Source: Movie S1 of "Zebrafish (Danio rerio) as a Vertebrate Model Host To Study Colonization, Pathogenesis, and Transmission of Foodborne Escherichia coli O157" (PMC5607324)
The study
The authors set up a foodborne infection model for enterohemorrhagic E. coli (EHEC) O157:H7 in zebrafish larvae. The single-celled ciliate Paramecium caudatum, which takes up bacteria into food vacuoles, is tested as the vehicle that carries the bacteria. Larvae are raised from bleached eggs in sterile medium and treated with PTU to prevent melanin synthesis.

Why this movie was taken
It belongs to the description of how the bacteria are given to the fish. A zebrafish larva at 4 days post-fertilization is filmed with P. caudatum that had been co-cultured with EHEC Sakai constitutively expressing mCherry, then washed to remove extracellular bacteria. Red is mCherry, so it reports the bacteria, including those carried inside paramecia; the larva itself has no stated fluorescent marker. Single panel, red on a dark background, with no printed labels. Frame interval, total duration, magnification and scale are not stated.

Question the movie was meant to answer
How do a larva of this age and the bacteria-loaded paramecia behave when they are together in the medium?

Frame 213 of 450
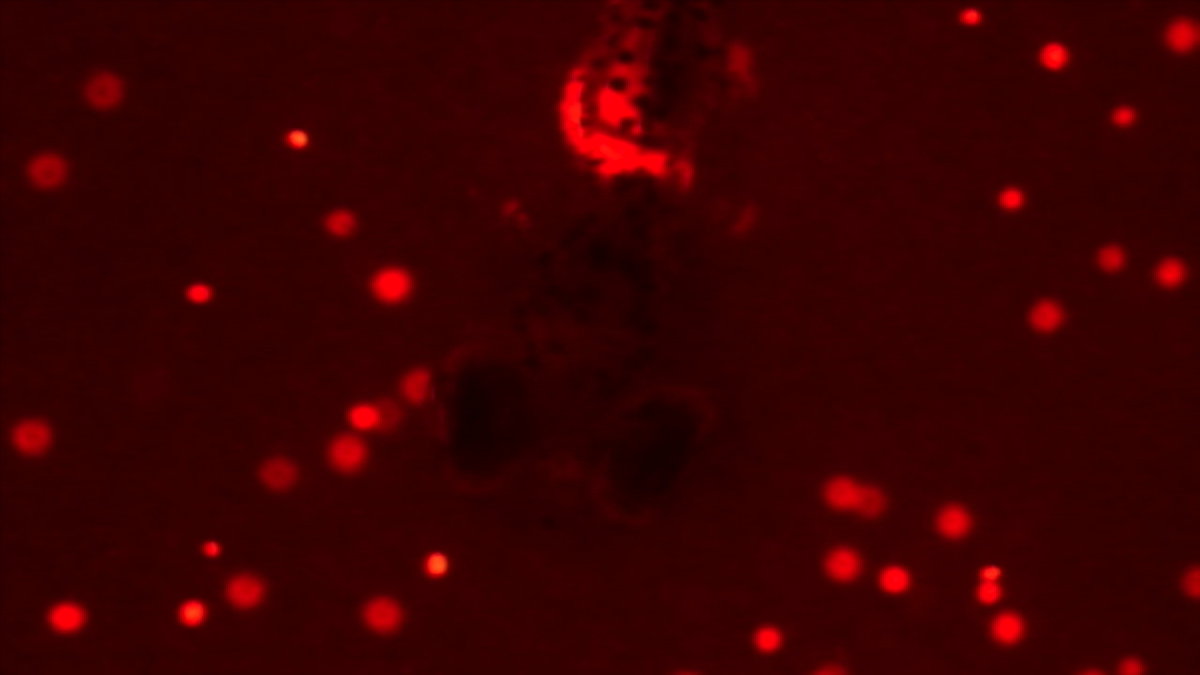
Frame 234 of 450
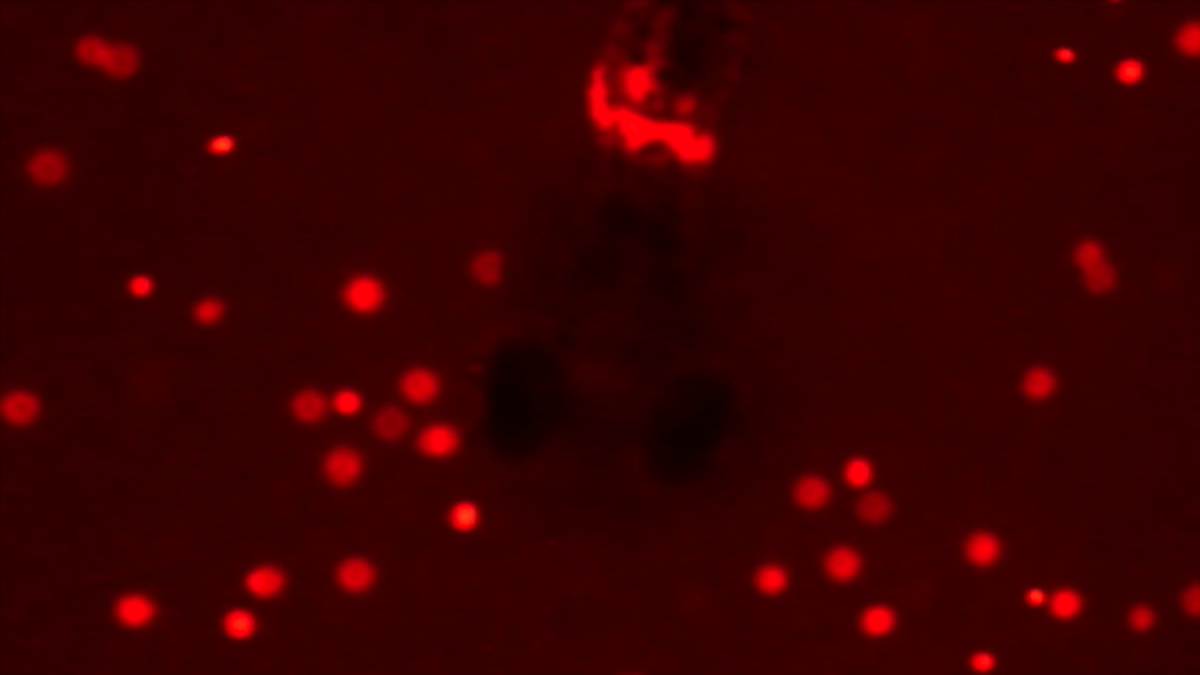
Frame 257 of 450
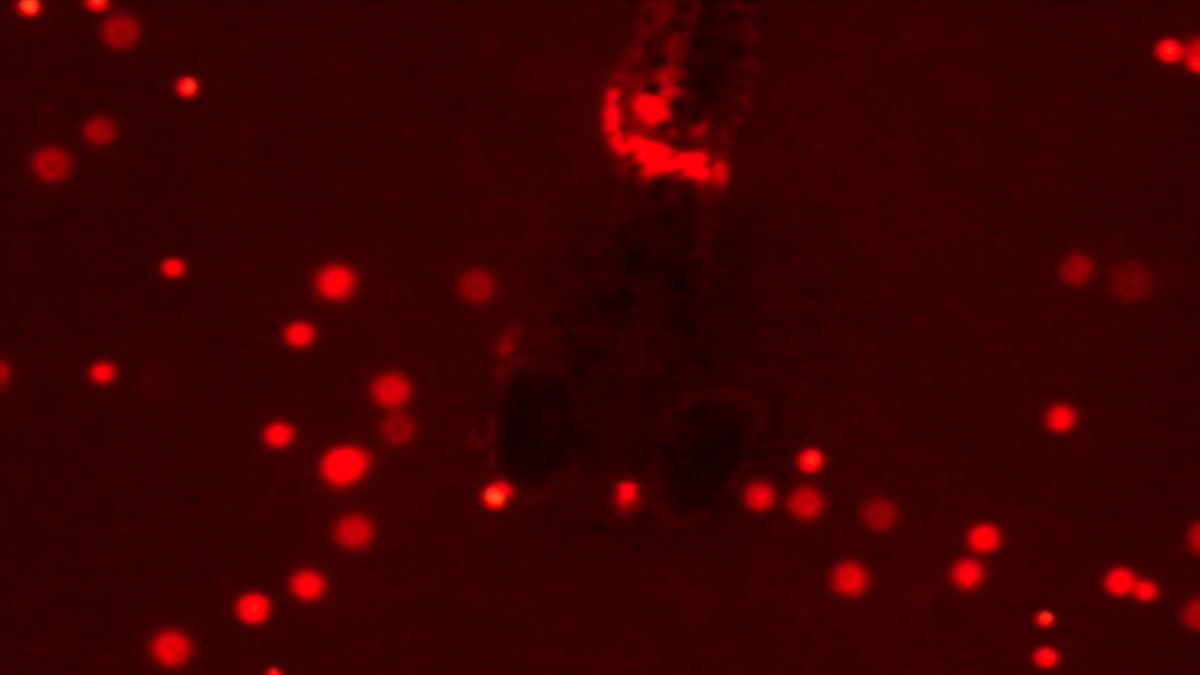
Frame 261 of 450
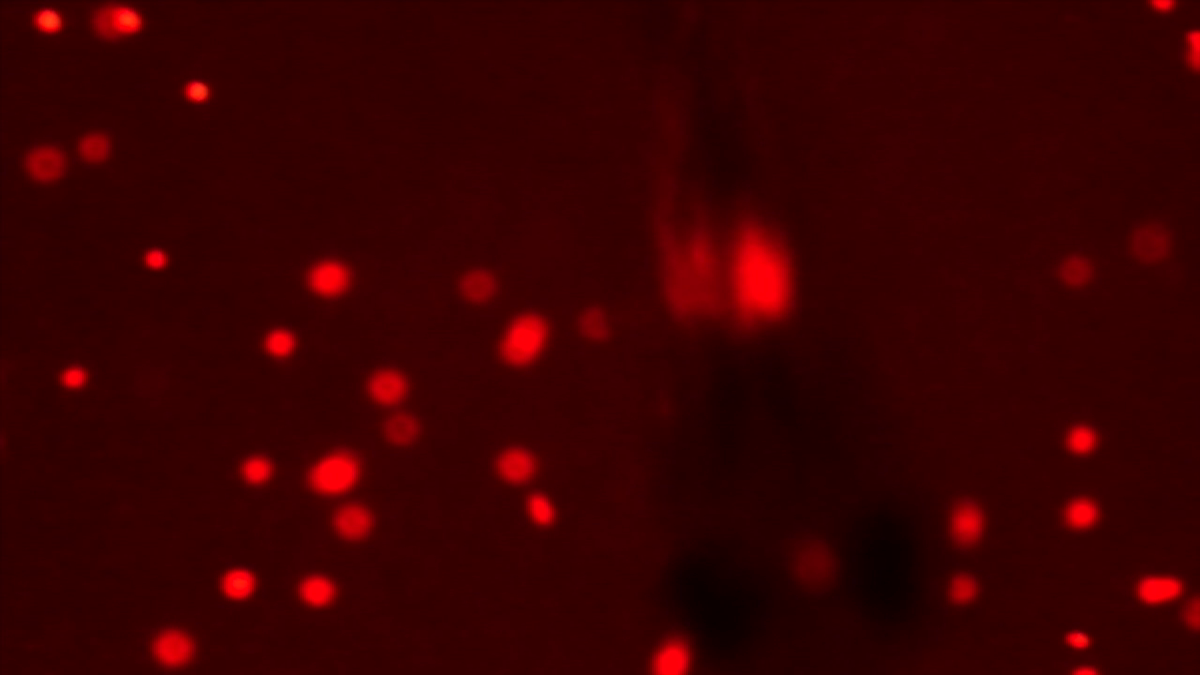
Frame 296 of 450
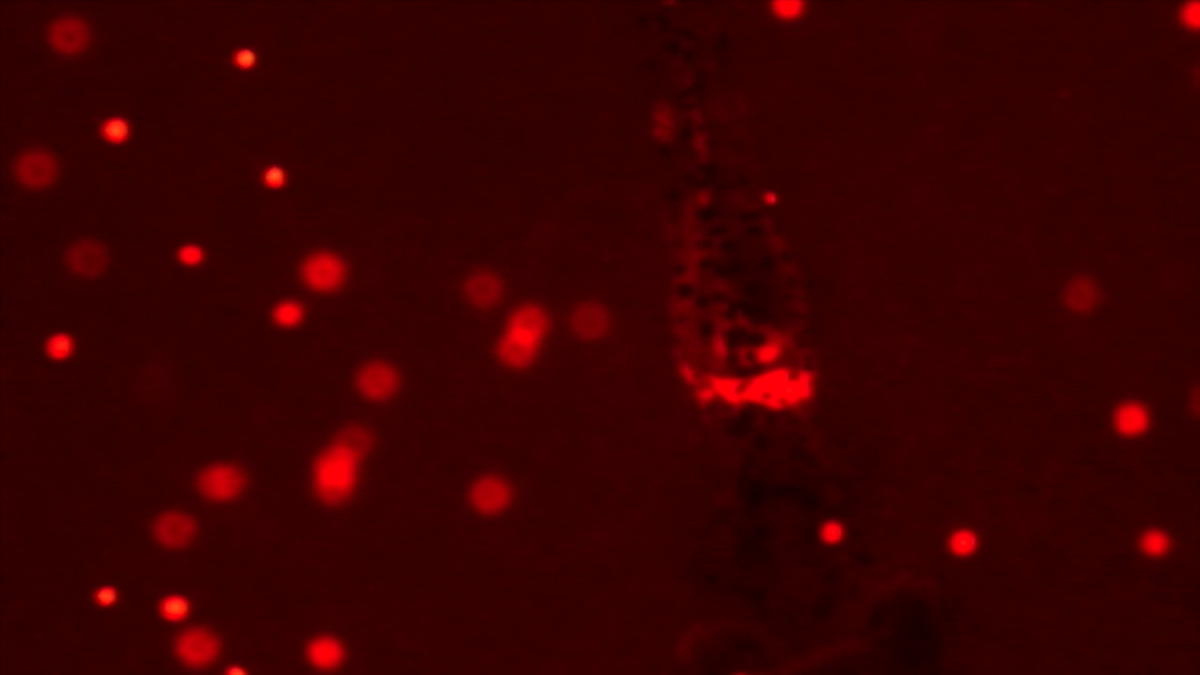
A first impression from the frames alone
Brief tailward recoils share one interval in two rest periods, and a burst falls on the same beat. Seen (from the notes' timings): recoils begin near frames 175, 195, 214 and 231, then again near 329, 346 and 366. Each gap is about 17-20 frames, though the two series are separated by turns and a new heading. The departure at 383 comes about 17 frames after the last recoil, where another would be due. Inference: a slow pacemaker, such as rhythmic pectoral-fin strokes or buccal movements, could pace station-keeping, and larger bouts might start at particular phases of it. Repeated images make each time good only to about two frames, and there are few events, so the phase link is weak.

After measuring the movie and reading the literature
A resting fish larva jerks backward repeatedly
In two of its four pauses, one zebrafish larva among paramecia made seven brief backward jerks about 0.6 seconds apart, but it made none in the other two pauses, and only one of its two departures fell near the beat.

Between swim bouts, one 4 dpf larva surrounded by bacteria-loaded paramecia repeatedly jerks backward. It does so in only two of four pauses. What moves it was not seen.

After removing repeated frames (184 distinct exposures in 450), separate tracks of gut and eyes show four tailward steps in one pause, starting at frames 175, 195, 214 and 231. Each is 11-17 px with a 4-9 px rebound, against ordinary variation of 1.1-1.4 px. A second pause on a new heading has three more, starting at 329, 346 and 366. Distant paramecia do not share the steps, so the stage did not jolt. Six of seven events end net tailward. The one at 346 goes back 33 px and then forward 56 px, so it is a mixed movement.

The spacing is narrow: 8, 8, 7 and then 7, 8 exposures, about 0.57-0.65 s using the Fig S2 clock. Events scattered at random in those two pauses would seldom be this even (0.0003-0.003). The test was chosen after seeing the data and rests on five gaps in one fish.

The proposed pacemaker is not supported. Frames 6-75 pass about 3.7 periods without a recoil; frames 266-297 also have none, over a weaker 1.7 periods; and a beat is missing near 251. Of two departures, one is off beat (1.3-1.45 periods) and one is near it (0.92). The second follows forward creep that is partly bulk water flow. Two random departures would give at least one such hit 63% of the time.

The cause is inferred. The tail gives a mixed answer: still at 366, altered at 332 as if the body rolled, blurred and shifted at 346-349, and out of view in the first series. Pectoral-fin strokes remain the likeliest single cause, at about 45%. Larvae are known to extend both fins, sometimes repeatedly, to brake and back after strikes (PMC3281131), though no strike was seen here. Small tail bouts or posture corrections (25%) and mouth pumping (20%; 93.8 breaths per minute in older, lightly anaesthetised larvae, PMC4839714) are open.

The source paper says only that larvae prey on paramecia; Fig S2, Fig 1, Fig 2 and Fig S1 show no kinematics, and Movie S2 cannot test the point. Backward bouts are under 1% in free larvae (PMC6783269), so this run is unusual, but backing itself is known. This is a modest behavioural detail from one fish. High-speed brightfield of fins, jaw and tail would settle it.

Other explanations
1. Small tail-driven bouts or roll/pitch corrections, about 25%. For: tail blur and net forward travel at 346-349, tail change at 332; bout-like duration of about 147 ms. Against: 366 is a rigid backward shift with a still tail; backward bouts are under 1% in free larvae. 
2. Intermittent mouth/opercular pumping or expulsion, about 20%. For: 93.8 breaths/min (1.56 Hz) reported in larvae. Against: those were 14-16 dpf and lightly anaesthetised; no recoil in frames 6-75; water motion at the snout could not be measured. 
3. Slow sustained pacemaker that gates bouts (first reader), about 5%. For: gaps of 7-8 exposures in two rests. Against: no recoil in 2 of 4 rests, one missed beat, 1 of 2 departures on beat; two random departures give at least one such hit 63% of the time. 
4. Stage jolt, repeated frames or splice, about 2%. Against: far paramecia do not share the steps; intervals survive removal of repeats. 
Other, about 3%.

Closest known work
Nearest: PMC3281131 (passages read). Larvae with Paramecium caudatum; almost all strikes are followed by simultaneous, sometimes repeated, pectoral-fin extension, and fins serve braking and backing. Same: species, prey, backing. Differs: tied to a strike, no 0.6 s interval in the passages read. Left as new: seven backward-starting jerks at 0.57-0.65 s in two pauses of one fish, with no strike seen.
PMC4097112 (passages read): fins beat near 30 Hz in bouts of about 147 ms; fin-only bouts are uncommon. Differs: forward slow swimming.
PMC3650304 (passages read): hunting swims chained at 324 down to 124 ms. Differs: shorter, shrinking intervals, approaching swims.
PMC6783269 (passages read): inter-bout intervals about 1.1-2.1 s with large SD; backward bouts under 1% and excluded. Differs: no backing series.
PMC4839714 (passages read): 93.8 breaths/min at 14-16 dpf. Differs: age, anaesthesia, no recoil in the passages read.
PMC3675323 (passages read): aborted strikes and jaw protrusions; no repeated recoil in the passages read.
PMC13520728 (abstract only): cichlid larvae swim backward with pectoral fins; zebrafish contrasted as tail-driven.

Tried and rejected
Whole-frame difference as an event detector: mixes fish and paramecia. Fixed-reference registration: drifted as the fish rotated; replaced by frame-to-frame template tracking. Flow around the snout to tell a mouth jet from fin strokes: too few, self-propelled neighbours, inconclusive. Eyes lead gut by about one exposure in rest A: head-first motion or camera readout order, not interpreted. Tail width by second moment: confounded by paramecia; replaced by strip matching and sharpness, which detects the visible bout at 383 (sharpness 1.39, r 0.16) and overturned my first view that the tail stays straight in all three events.

